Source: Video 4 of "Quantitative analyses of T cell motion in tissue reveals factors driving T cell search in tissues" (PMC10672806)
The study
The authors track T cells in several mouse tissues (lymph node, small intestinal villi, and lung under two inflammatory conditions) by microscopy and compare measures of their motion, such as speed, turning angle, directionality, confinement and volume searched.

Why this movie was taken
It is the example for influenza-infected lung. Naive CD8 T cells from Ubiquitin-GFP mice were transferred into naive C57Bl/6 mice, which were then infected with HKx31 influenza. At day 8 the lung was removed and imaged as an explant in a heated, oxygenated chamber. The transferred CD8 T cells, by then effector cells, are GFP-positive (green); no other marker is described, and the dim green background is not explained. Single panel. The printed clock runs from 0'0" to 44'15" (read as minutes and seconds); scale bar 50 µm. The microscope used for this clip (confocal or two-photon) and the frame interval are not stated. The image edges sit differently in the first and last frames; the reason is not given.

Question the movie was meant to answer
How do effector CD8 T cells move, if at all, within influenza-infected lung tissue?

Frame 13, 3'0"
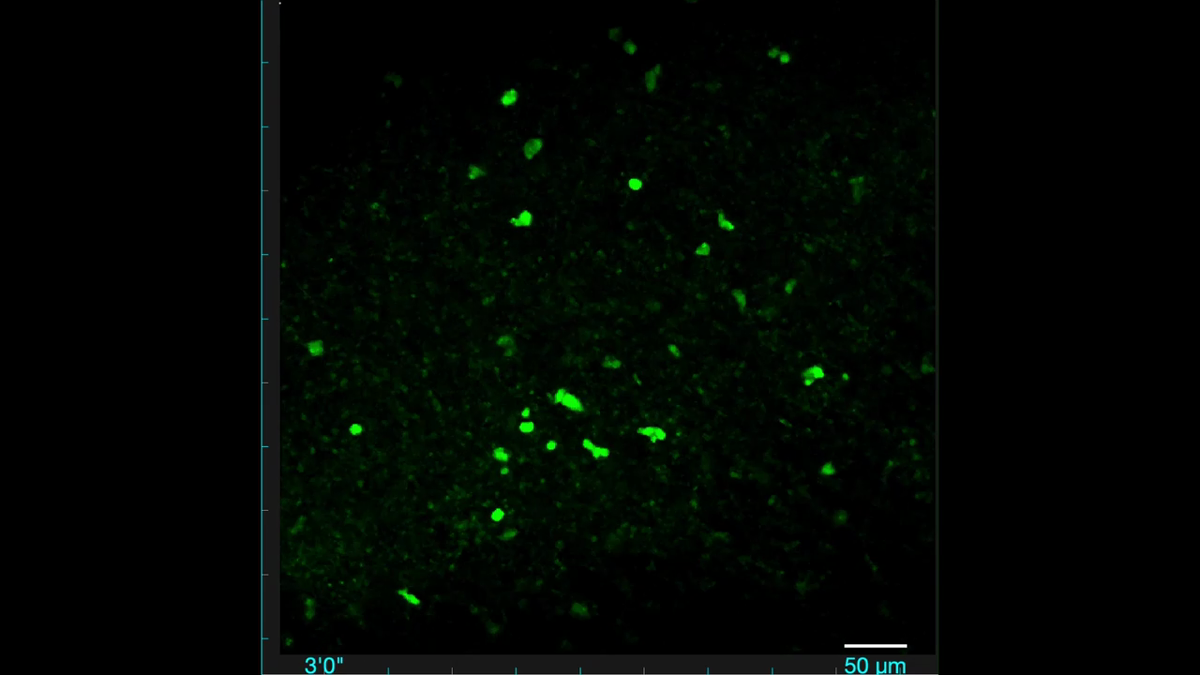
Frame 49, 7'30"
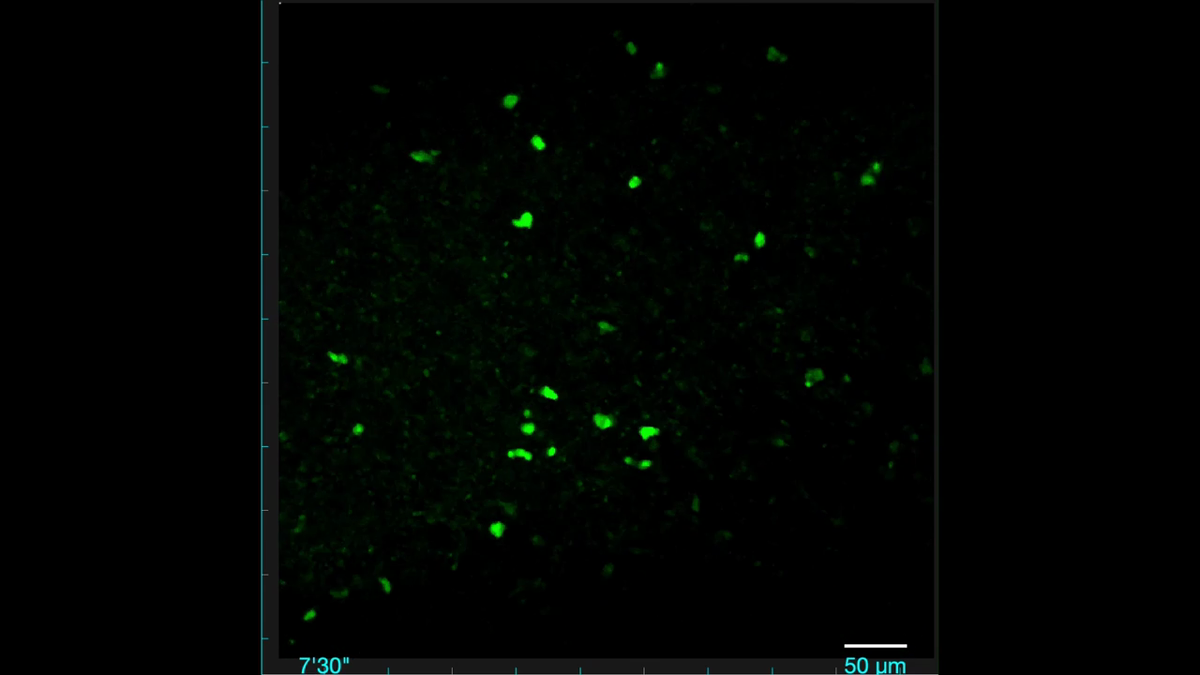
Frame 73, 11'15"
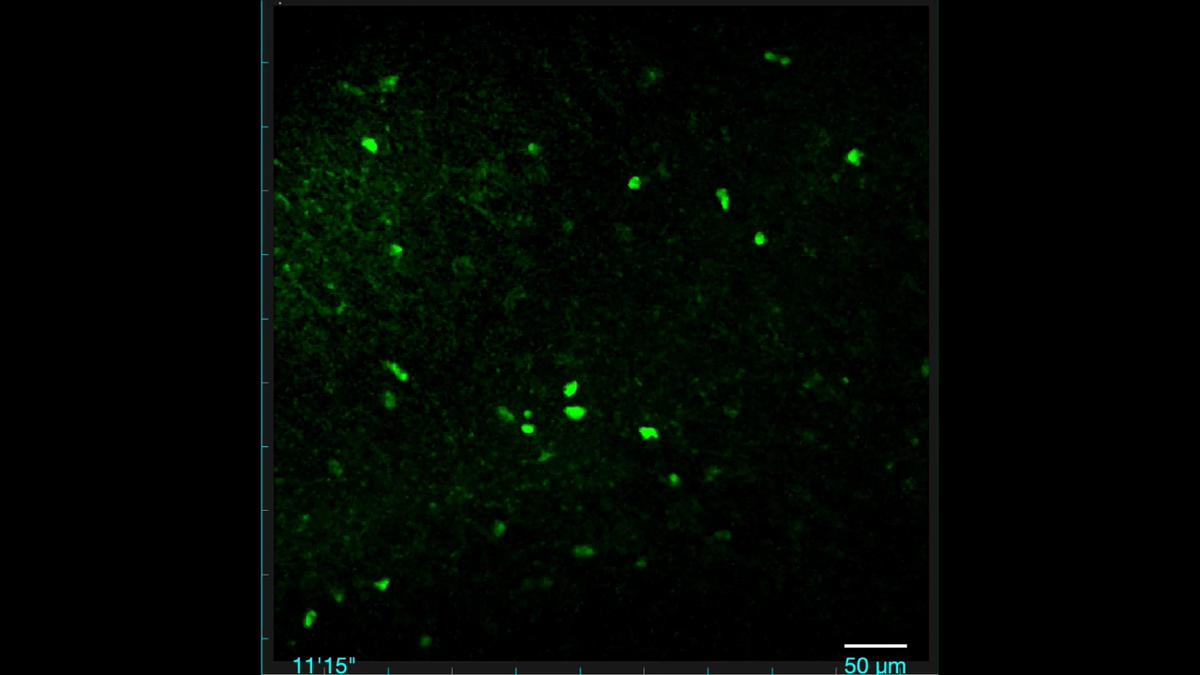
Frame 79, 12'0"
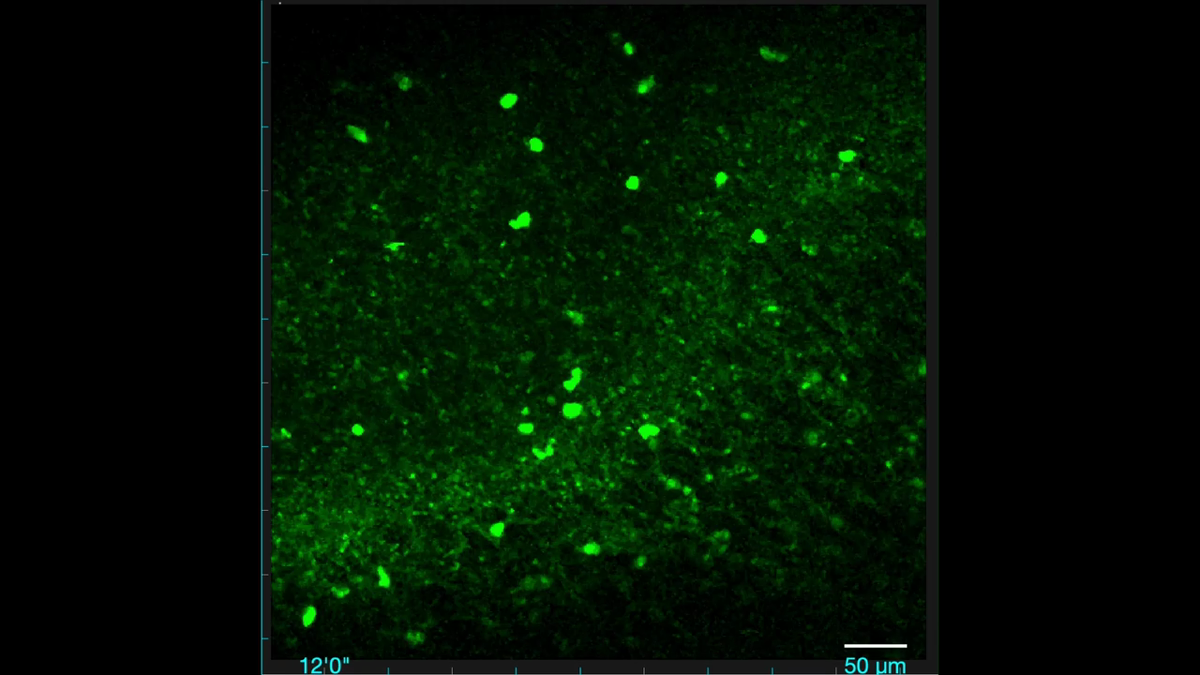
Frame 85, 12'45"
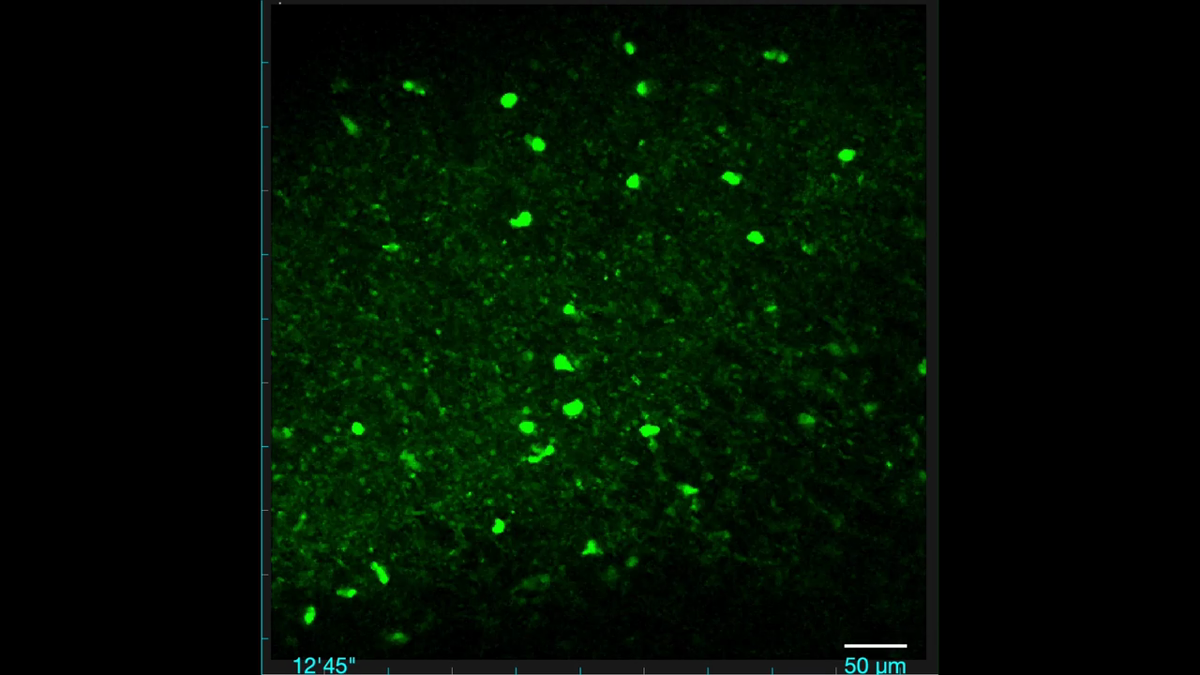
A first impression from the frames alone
A very small stationary GFP body is visited repeatedly by T cells for almost the whole movie. The notes date the held small cell from about 18'0". The contact sheets show a similar body, only about 6-8 µm across, at nearly the same place relative to the anchored neighbour from about 3'0" to 44'15". Different larger cells lie against or over it around 8'15"-12'45", 16'30"-23'15", 27'45", 34'30"-38'15" and 41'15"-44'15". It is small for an effector T cell. Inference: it could be a shrunken or dying T cell, a GFP-loaded phagocyte, or a T cell fixed on an antigen-bearing target that draws re-inspection. Chance crossing in a crowded spot would look similar, and identity is uncertain where profiles merge (9'45"-14'15", 17'14", 22'30", 35'15"-38'15").

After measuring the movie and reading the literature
Small held GFP body attended by T cells
In flu-infected mouse lung, one small, slowly creeping green body had other T cells touching or overlapping it in about two fifths of a 44-minute film, more than most nearby spots, but what it is and whether it drew them are untested.

What cannot be tested comes first: the film has no depth, antigen, death or phagocyte marker, so the body's identity and any cause of the visits are open. This is one body in one film, noticed before it was measured.

The body is real. The film holds 57 distinct time points, and the body can be followed except at frame 73, when held cells across the field fade, and while hidden at 265-289. It is 6-8 um across and covers 53 um2; 6 of 9 other held bodies are larger and 3 are as small. It creeps about 11 um from its anchored neighbour, so it is held only loosely.

Other T cells come to it. One stays beside it from about frame 49-55 until 163-169; another slips past at 163-175; one bridges to it from below at 253; a large one covers it at 265-283 and stays alongside. The first reader's first two visits are mainly one long stay.

Is this more than crowding? Other cells touch or merge with it at 40% of time points; none of the 9 other held bodies exceeds 21%. When an identical disc is placed at 54 nearby grid sites, 1 of 54 is touched as much (mean 13%), and none has as many touch episodes. Leaving out the odd and merged frames, 3 of 54 match it. Against this, approaches within 4.8 um are no more frequent than nearby (14 of 54 sites have as many), a wider ring gave only a weak excess (P=0.08), and neighbouring sites are not independent. The excess is moderate and selected after viewing.

In LPS lung and lymph node, held cells were touched 0-10% of the time, with 1 lymph-node site at 70% within 4.8 um; drawn tracks and a short film limit that comparison.

The most economical account is a pocket of confined effector T cells around a poorly motile small T cell. Engagement with an unlabelled antigen-bearing cell is the main rival; overlap in depth, or a dying cell or loaded phagocyte, are less likely.

The source paper's Figs 1-6 plot pooled slow, confined, back-turning motion in influenza lung and, in the parts examined, no visits. The nearest known result opened is many CD8 T cells staying on one infected cell in Listeria foci; long T cell-DC contacts in influenza lung and confined back-and-forth motion in LPS lung are also known. What remains new is one suggestive site, with its cause untested.

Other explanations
1. T cells repeatedly engage an unlabelled antigen-bearing cell here, the small body being a held T cell on it: about 25%. For: touch excess over matched sites, different visitors, wrapping and bridging shapes (frames 253, 265-289); the first visitor and the body dim together at frame 73, which fits a shared depth but weakly, as the windows overlap. Against: no antigen or target label, near-approach episodes ordinary, one site.
2. Projection overlap with cells at other depths as the full account: about 12%. For: depth cannot be recovered from the rendered view. Against: visitors change shape along the body; frame 73 argues against it for visitor 1 only.
3. Dying cell, fragment or GFP-loaded phagocyte inspected by T cells: about 8%. For: small, round, hardly moving. Against: no fragmentation or lasting loss of signal in 44 min, though saturation hides modest fading; the 3 other equally small held bodies are touched 4%, 11% and 19% of the time.
4. Different bodies in turn at the spot: unlikely outside the merged frames (stable size, smooth path); not excluded across 265-289.
5. Repeated or spliced frames: repeated, but the 57 distinct time points show progressive motion, so this does not create the stays.

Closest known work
Nearest: PMC3063765 (passages opened): at Listeria foci in spleen many effector CD8 T cells stay on the same infected cell for up to 30 min and are slowed and confined. Same kind of behaviour; there the target is labelled, here it is not, and tissue and pathogen differ. What is left as new is only one unlabelled example, around a small GFP body, in influenza lung.
PMC3606384 (passages opened): days 6-8 influenza lung, T cells near DC clusters form long-lived contacts; same infection and stage, no small GFP body or repeat visits in the passages read.
PMC5028057 (passages opened): influenza trachea, arrest reversed by blocking peptide/MHC; explains holding, not visiting.
PMC5647329 (passages opened): LPS lung, T cells move back and forth in a confined way for tens of minutes; an account of lingering that does not need viral antigen.
PMC8410835 (passages opened): in the B16F10 model, two to nine distinct CTLs contact one tumour cell before it dies; same serial-visit idea, other target.
PMC7669268 (passages opened): CTL swarming to tumour targets by CCL3/CCL4; differs in scale and system.

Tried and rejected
An annulus count around static pixels gave 0.89 even for an isolated cell because its own edge leaked in; discarded for tracked components, which give 0.00 for isolated cells and recover the body's merged frames. The first local null used 400 overlapping sites and could not treat the body and the sites identically; a check replaces it with 54 grid sites and one disc rule, and changes the reading: touch episodes are enriched, near-approach episodes are not. A check's site (603,643) is the scale bar. A check returned nothing; a check stopped on its last site, measured in a check. Brightness around visits was not used (saturated). Searches on revisiting and dying T cells found nothing closer.

